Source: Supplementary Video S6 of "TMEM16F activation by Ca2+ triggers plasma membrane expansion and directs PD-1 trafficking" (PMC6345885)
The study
The authors raise cytoplasmic calcium in Jurkat cells, a human T cell line, with the calcium ionophore ionomycin, and study how the plasma membrane responds and what part TMEM16F, a calcium-gated ion channel linked to phospholipid scrambling, plays in this.

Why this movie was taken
It follows intact, unpatched wild-type cells at the confocal microscope. The cells are in Ringer's solution with 3 µM K7r, a rhodamine-labelled hepta-lysine peptide that binds anionic phospholipids such as phosphatidylserine when they are on the outer cell surface. The dye is in the bath, so the medium can look grey. 5 µM ionomycin is added at 50 s. One panel, one grey channel, taken to be K7r; the matching figure also used the calcium dye Fluo-4, which does not seem to be displayed here. The printed clock runs from 0 to 275 s over 56 frames, about 5 s apart. Scale bar 10 µm.

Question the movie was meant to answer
Does K7r labelling of the cells change after ionomycin, and if so when and where?

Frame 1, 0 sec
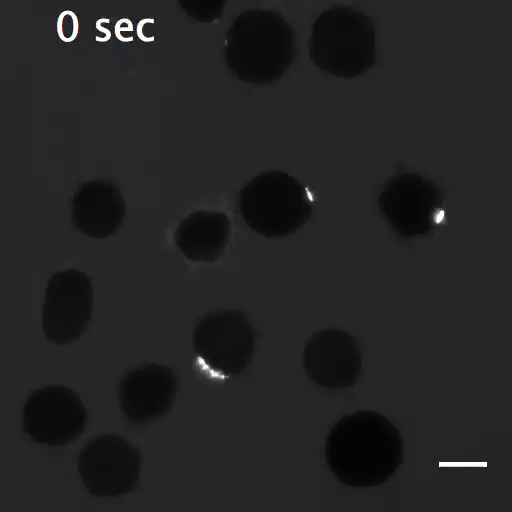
These resting Jurkat T cells keep their plasma membranes asymmetric, with phosphatidylserine (PS) held mainly on the cytoplasmic leaflet. From other work, ATP-driven flippases return PS inward, while TMEM16F, which lets lipids move down their gradients between leaflets, stays shut at the roughly 100 nM calcium of a resting cell. Ionomycin will carry calcium across the membranes, and the experiment asks whether this opens the TMEM16F-dependent route and puts anionic lipid on the outer surface, where the polycationic K7r can bind it. Calcium itself is not displayed here, so only the surface response can be read.

At 0 s, 50 s before ionomycin, most cells are intact and unlabelled: they exclude the peptide, appearing as dark bodies about 10–16 µm across against the K7r-containing medium, and most have no bright rim. So their outer leaflets offer little for K7r to bind. A few cells differ. Three carry bright K7r at one restricted site, one of them as a beaded crescent along part of its edge and two as compact spots; a fourth has a faint, irregular fringe, and the upper round cell has a tiny speck at its edge. These could be local PS exposure, or attached vesicles or membrane fragments with exposed anionic lipid. Whatever their origin, they predate the stimulus, so a response to ionomycin must appear as new or spreading label beyond these sites. The crescent cell and the angular spotted cell already have slightly ragged, unlabelled outlines, so later bulging there must be judged against an uneven start.

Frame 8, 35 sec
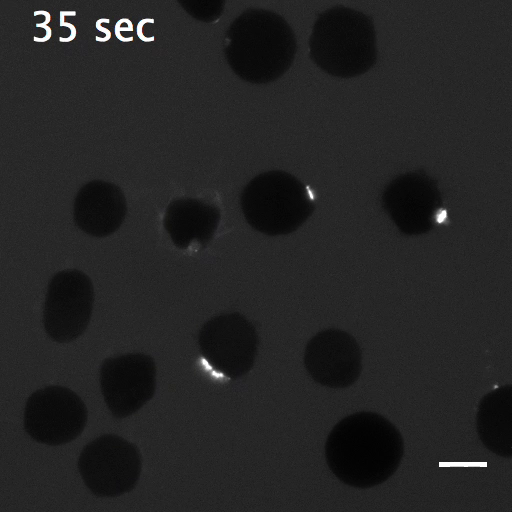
Before ionomycin, the resting cells keep their outer leaflets largely free of sites for K7r: over 35 s in the peptide, most membranes gain no bright rim and the cell interiors stay dark, so the peptide is neither building up on them nor leaking in. The bright patches on the three marked cells neither spread nor multiply, which argues against scrambling already under way there, though not for any one origin of the patches.

The fringed cell is the most active. It changes shape, shifts about 4 µm, and by 20 s has an indentation holding weakly labelled material that persists. Its fringe is probably thin ruffles or filopodia, binding a little K7r through low PS or other surface negative charge. A lower cell also shifts by about 4 µm and becomes more angular without gaining label, so movement alone does not expose binding sites. Another cell enters from the edge, already carrying a small spot.

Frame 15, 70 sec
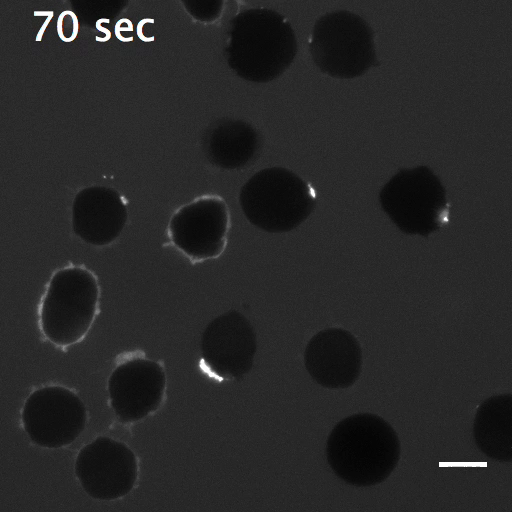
Within 10–20 s of ionomycin, some Jurkat cells begin exposing anionic lipid, probably PS, all around their surface. The elongated cell gains a faint K7r edge by 60 s and a continuous, brightening rim by 70 s; the previously fringed cell is encircled from 65 s. Their interiors stay dark, so the peptide is binding outside rather than entering through ruptured membrane. This fits calcium opening a scrambling route such as TMEM16F, though neither calcium nor the channel is tested here.

The response is uneven: neighbours in the lower group show weaker, patchy rims, while several other cells remain unlabelled, perhaps through uneven ionomycin arrival or differing calcium thresholds. The rims are knobbly, suggesting folded or protruding membrane, and one angular cell carries a broad labelled lobe, possibly a ruffle or bleb. The pre-existing crescent does not spread, so old patches are not seeding the response. A compact spot that appears on one round cell by 60 s, with loose specks nearby, could be drifting material, since another cell also arrives after the addition.

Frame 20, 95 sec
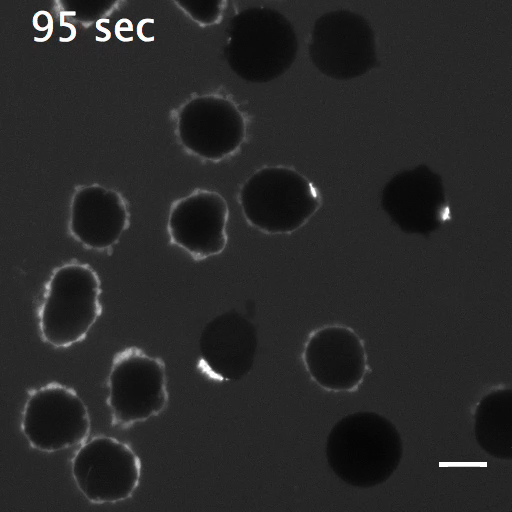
Anionic lipid exposure is spreading through the population, with each cell joining after its own delay. Between 75 and 85 s the lower group gains fuller rims, and the round cell to its right and the round cell with the compact spot label around most of their edges. The cell with the older bright spot starts at about 80–85 s and is ringed by 95 s, with K7r also on the side far from the spot, again arguing against spread from an old patch. In most of these cells the whole edge labels within about 5–15 s, suggesting that scrambling works across the whole surface, while latency probably reflects calcium entry or slow TMEM16F activation. The cell at the right margin is an exception: it begins at about 80–85 s with patches beside its own small speck and has only a partial rim at 95 s, so exposure there may start locally.

The rims thicken into knobs, perhaps ruffles or membrane newly added to the surface, with interiors still dark. The upper cell's apparent enlargement is mostly its movement into focus, not swelling; its spiky rim is clear by 85 s. The compact spot fades into the rim by 95 s, fitting loosely attached material. The crescent cell still lacks a rim but by 90–95 s carries a distinct protrusion that is as dark as the cell, so K7r neither binds nor enters it. The angular cell with a spot and several others also lack rims, so the response remains incomplete.

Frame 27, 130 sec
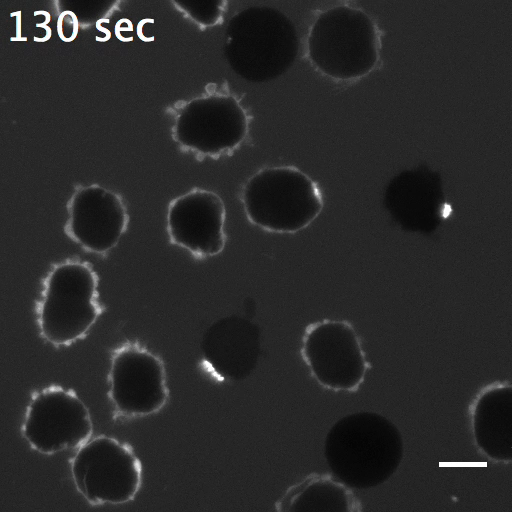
The exposed membrane is now being remodelled as well as labelled. On the spiky upper cell, knobs grow into hollow, K7r-outlined bubbles about 2 µm across by 120 s. These are probably small blebs, or vesicles still attached, formed as membrane is added or detaches from the cortex as calcium weakens the actin support. In other experiments on Jurkat and related cells, calcium and TMEM16F enlarge the membrane mainly by opening invaginations held shut by dynamin, with little contribution from vesicle or organelle fusion (PMC8371123); this movie cannot tell these sources apart. The broad lobe on the lower angular cell breaks into fine spikes by 130 s, which suggests it was folded membrane rather than a bleb.

New cells still join: the upper right cell shows a faint edge at about 120 s and a full rim by 130 s. The cell at the right margin completes its visible outline more slowly, label reaching its far side over about 30 s. The round cell almost touching the upper right cell stays unlabelled, so uneven ionomycin arrival looks less likely than cell-to-cell differences in calcium handling or scrambling machinery. The crescent cell, the spotted angular cell and the lower round cell also lack rims. A labelled cell entering below drifts in already labelled, so its onset is unknown.

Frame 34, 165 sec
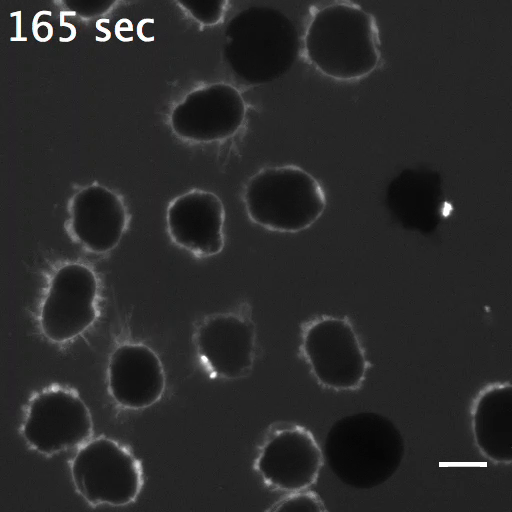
The crescent cell now joins the response, about 95–100 s after ionomycin, extending the range of delays between cells. The dark, unlabelled protrusion it had carried since about 95 s was still there at 140 s, so that membrane stood out well before K7r bound it. At 145 s faint label outlines this protrusion and a second bubble, both away from the crescent, and by 155 s a thin, uneven rim surrounds nearly the whole cell. Again, exposure does not spread from the old patch.

Cells already labelled keep reshaping. A loose cluster of labelled material lies against the upper cell at 140 s and is gone by 145 s, and that cell's bubbles give way to thin threads by 150 s. The lower angular cell extends fine filaments of roughly 5–8 µm while its body becomes rounder and smoother. These are probably tubules or filopodia-like folds holding excess membrane, or bubbles drawn out as their cortical support fails; the lost cluster may be shed membrane or drifting debris. Interiors remain darker than the bath, arguing against rupture.

Two smooth round cells and the spotted angular cell still lack rims, one of the round cells even beside a labelled newcomer, which favours differences between cells over uneven drug delivery.

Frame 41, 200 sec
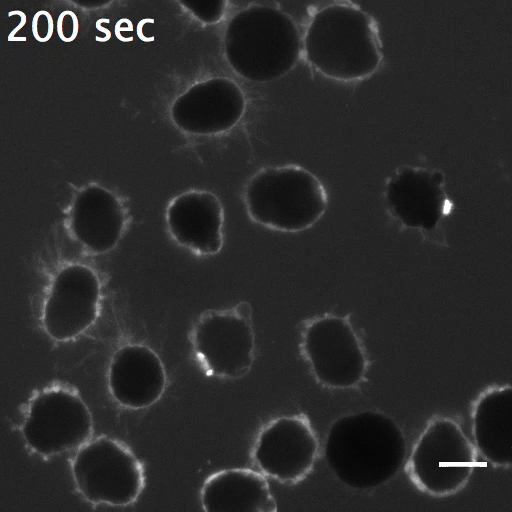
The spotted angular cell is now exposing anionic lipid, about 130–140 s after ionomycin. It is bare at 175 s, has a faint trace at 180 s, and is thinly edged around most of its outline by 190 s, including on the side opposite its unchanged spot. Its outline was scalloped before labelling, as the crescent cell's protrusion was, so shape change may precede K7r binding. But both cells were somewhat ragged before ionomycin, so calcium need not have caused the first irregularities.

The two smooth round cells begin even later, about 145–150 s after ionomycin. The upper one, hard to judge earlier beside its neighbours' threads, gains a thin rim at 195 s that nearly encircles it by 200 s. The lower one has faint label on about half its edge by 200 s, with the first fine bumps. They were therefore slow rather than unable to respond, though why they lagged cannot be told here.

The crescent cell's rim fills in, and its protrusion becomes a clear bubble about 3 µm wide. Threads on the upper and left elongated cells lengthen and spread, and loose labelled specks become more common between cells. Some are probably shed membrane, as Jurkat cells are known to shed membrane after calcium-driven expansion (PMC8371123), although threads cut end-on would look similar. A cell arriving by 190 s is already labelled and folded, so its onset is unknown.

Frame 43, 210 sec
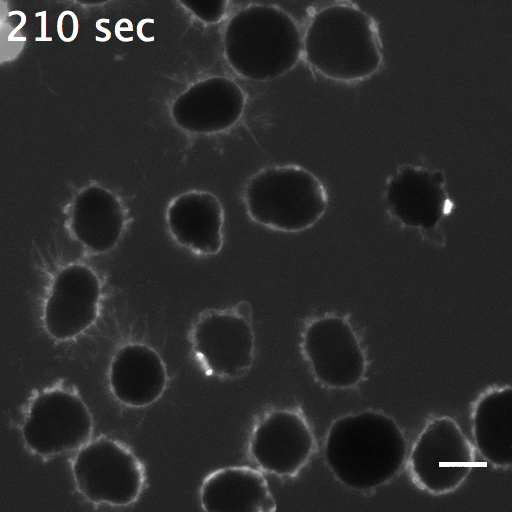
The last two round cells complete their rims. The upper one is ringed throughout by 205 s, including stretches away from its neighbours' threads, so it is exposing its own anionic lipid. On the lower one K7r goes from about half of the edge at 200 s to all round by 210 s, still dim, so even these slow cells need only about 10–15 s once they start. This again fits scrambling across the whole surface rather than spread from one point.

The lower cell loses its smooth outline at the same time, gaining fine bumps and a small labelled bulge. Here shape change and label appear together, so deformation does not visibly precede exposure in this cell. On the spotted cell the rim continues to fill in and its thin membrane flap stays outlined.

Two bodies filled with label drift through at 205 s, and one remains at the edge by 210 s. They are probably dead cells or debris that K7r has entered, a useful contrast to the interiors of the responding cells, which stay darker than the bath.

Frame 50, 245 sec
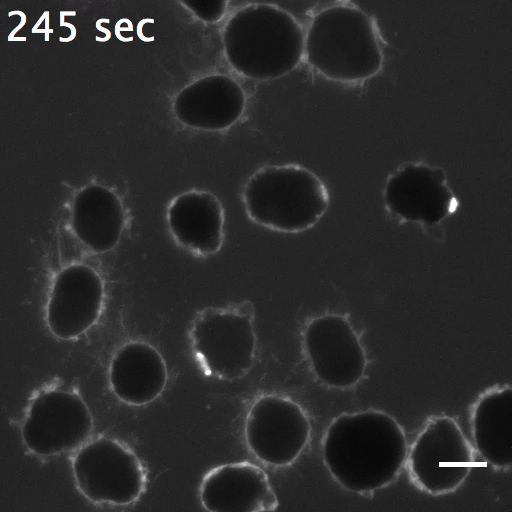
Anionic lipid exposure has now reached essentially every cell in view, and no new onset remains to be seen. The lower round cell, ringed at 210 s, brightens until about 230–245 s, and its knobbly rim ends up about as bright as those of many early cells; the upper round cell likewise levels off. A long delay therefore does not by itself mean a weak response. The crescent and spotted cells, also late, do remain dimmer, perhaps because less lipid has scrambled or less membrane is folded at their edge. The spotted cell's old spot stays compact.

Remodelling now outweighs new labelling. The lower angular cell, already rounded, keeps a fringe of fine filaments, and the left elongated cell's waist becomes shallower, perhaps as cortical actin loosens. The rim beside the crescent cell's bubble becomes more ruffled, but the bubble itself is still outlined. The upper cell's long threads become fewer and shorter while loose specks between cells remain numerous, which would fit shedding; retraction or movement out of focus could also explain the loss. Interiors remain darker than the bath, so the membranes still exclude K7r.

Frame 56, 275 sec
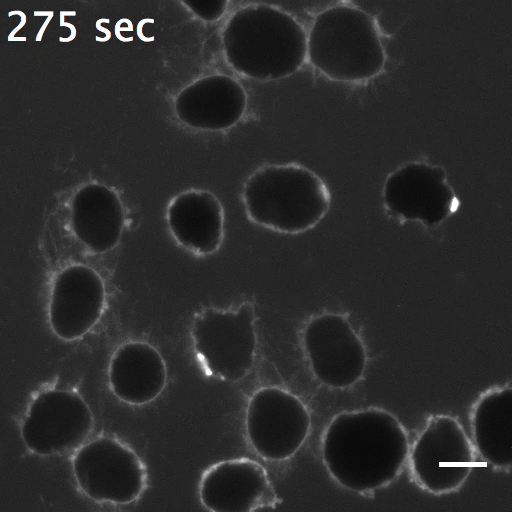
Anionic lipid exposure now holds roughly steady: over these 30 s no rim fades clearly and most barely brighten, although the lower round cell, among the last to start, still gains some label. Any flippase activity is therefore not clearing the outer leaflet. That is expected if calcium stays high, since raised calcium inhibits inward transport of these lipids in human erythrocytes (cited in PMC5680300) and TMEM16F is activated by calcium; calcium is not shown here.

The membrane keeps changing shape. The crescent cell's bubble is still outlined at 250 s, then narrows by 275 s into a small, spiky lobe. The bottom cell's bulge also becomes more pointed, and the spotted cell's thin flap fades. Fine threads become clearer between the crescent cell and its lower neighbour, and loop beside the left-hand cells, probably as excess membrane held in tubules or folds. Loose specks are still scattered between the cells.

Labelling thus began 10–20 s after ionomycin and started in one cell after another over about two and a half minutes. It stayed at the surface: interiors have brightened a little since the start, probably from glow of labelled membrane above and below, but remain darker than the bath. TMEM16F's role needs channel-deficient cells to test.

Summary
Jurkat cells normally keep PS on the inner membrane leaflet. Known work says flippases maintain this, while raised calcium can open TMEM16F and let lipids scramble. At 0 s, before ionomycin, most cells had no K7r rim; a few carried local patches or a faint fringe, and no rims formed before the addition at 50 s. Rims appeared on the first cells at 60–70 s. Others joined after individual delays: most by about 130 s, the crescent cell at 145–155 s, the spotted angular cell at 180–190 s, and the last two round cells at 195–210 s. In most cells exposure appeared around much of the edge within about 15 s, probably through scrambling across the whole surface; the cell at the right margin instead began in patches and took about 30 s or more. Membranes also formed knobs, bubbles and long threads, and loose specks gathered between cells, probably through added membrane, loosened cortex and some shedding. By 275 s nearly every cell in view was rimmed and labelling was roughly steady, with interiors still darker than the bath.

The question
Yes. K7r labelling changes after ionomycin, beginning 10–20 s later, at the outer surface. The movie answers when and where clearly: rims are absent from most cells at 0 s, present on some at 70 s, more widespread at 165 s and nearly universal by about 210 s. In most cells label rings the surface rather than spreading from the old patches, and interiors exclude it, unlike the filled bodies at 205 s. The cause is only partly answered. The 50 s baseline favours ionomycin, but there is no vehicle control, calcium is not displayed, K7r does not prove that the lipid is PS, and TMEM16F is not tested.

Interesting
First, delays range from 10 s to about 150 s, even between neighbours, yet most cells label within about 15 s once they start, and the two slowest end about as bright as early ones. Cells may differ in calcium handling or TMEM16F activity. I am confident of the spread, not its cause. Imaging Fluo-4 and K7r in the same cells, with tagged TMEM16F, would separate these.

Second, the crescent and spotted cells had unlabelled bulges before a rim formed, so calcium may alter cortex or membrane area before enough lipid scrambles for K7r to show it. My confidence is low: both cells were ragged before ionomycin, weak label could be missed, and in the lower round cell bumps and label appeared together. An actin reporter, a membrane dye and a sensitive PS probe, with and without TMEM16F, would test it.

Third, threads and specks multiply although cell bodies widen little. The two slowest round cells end roughly 5–10% wider than before ionomycin, but the visible edge changes from dark body to labelled rim and focus shifts after the addition, so even this is uncertain. Calcium can enlarge the plasma membrane area of cultured cells by over 50% (PMC8371123); if that happens here, the extra membrane must lie largely in folds and tubules, or be shed. I am moderately confident of the threads and specks, not of their origin. Capacitance recording for area, with z-stacks for volume, would distinguish these.

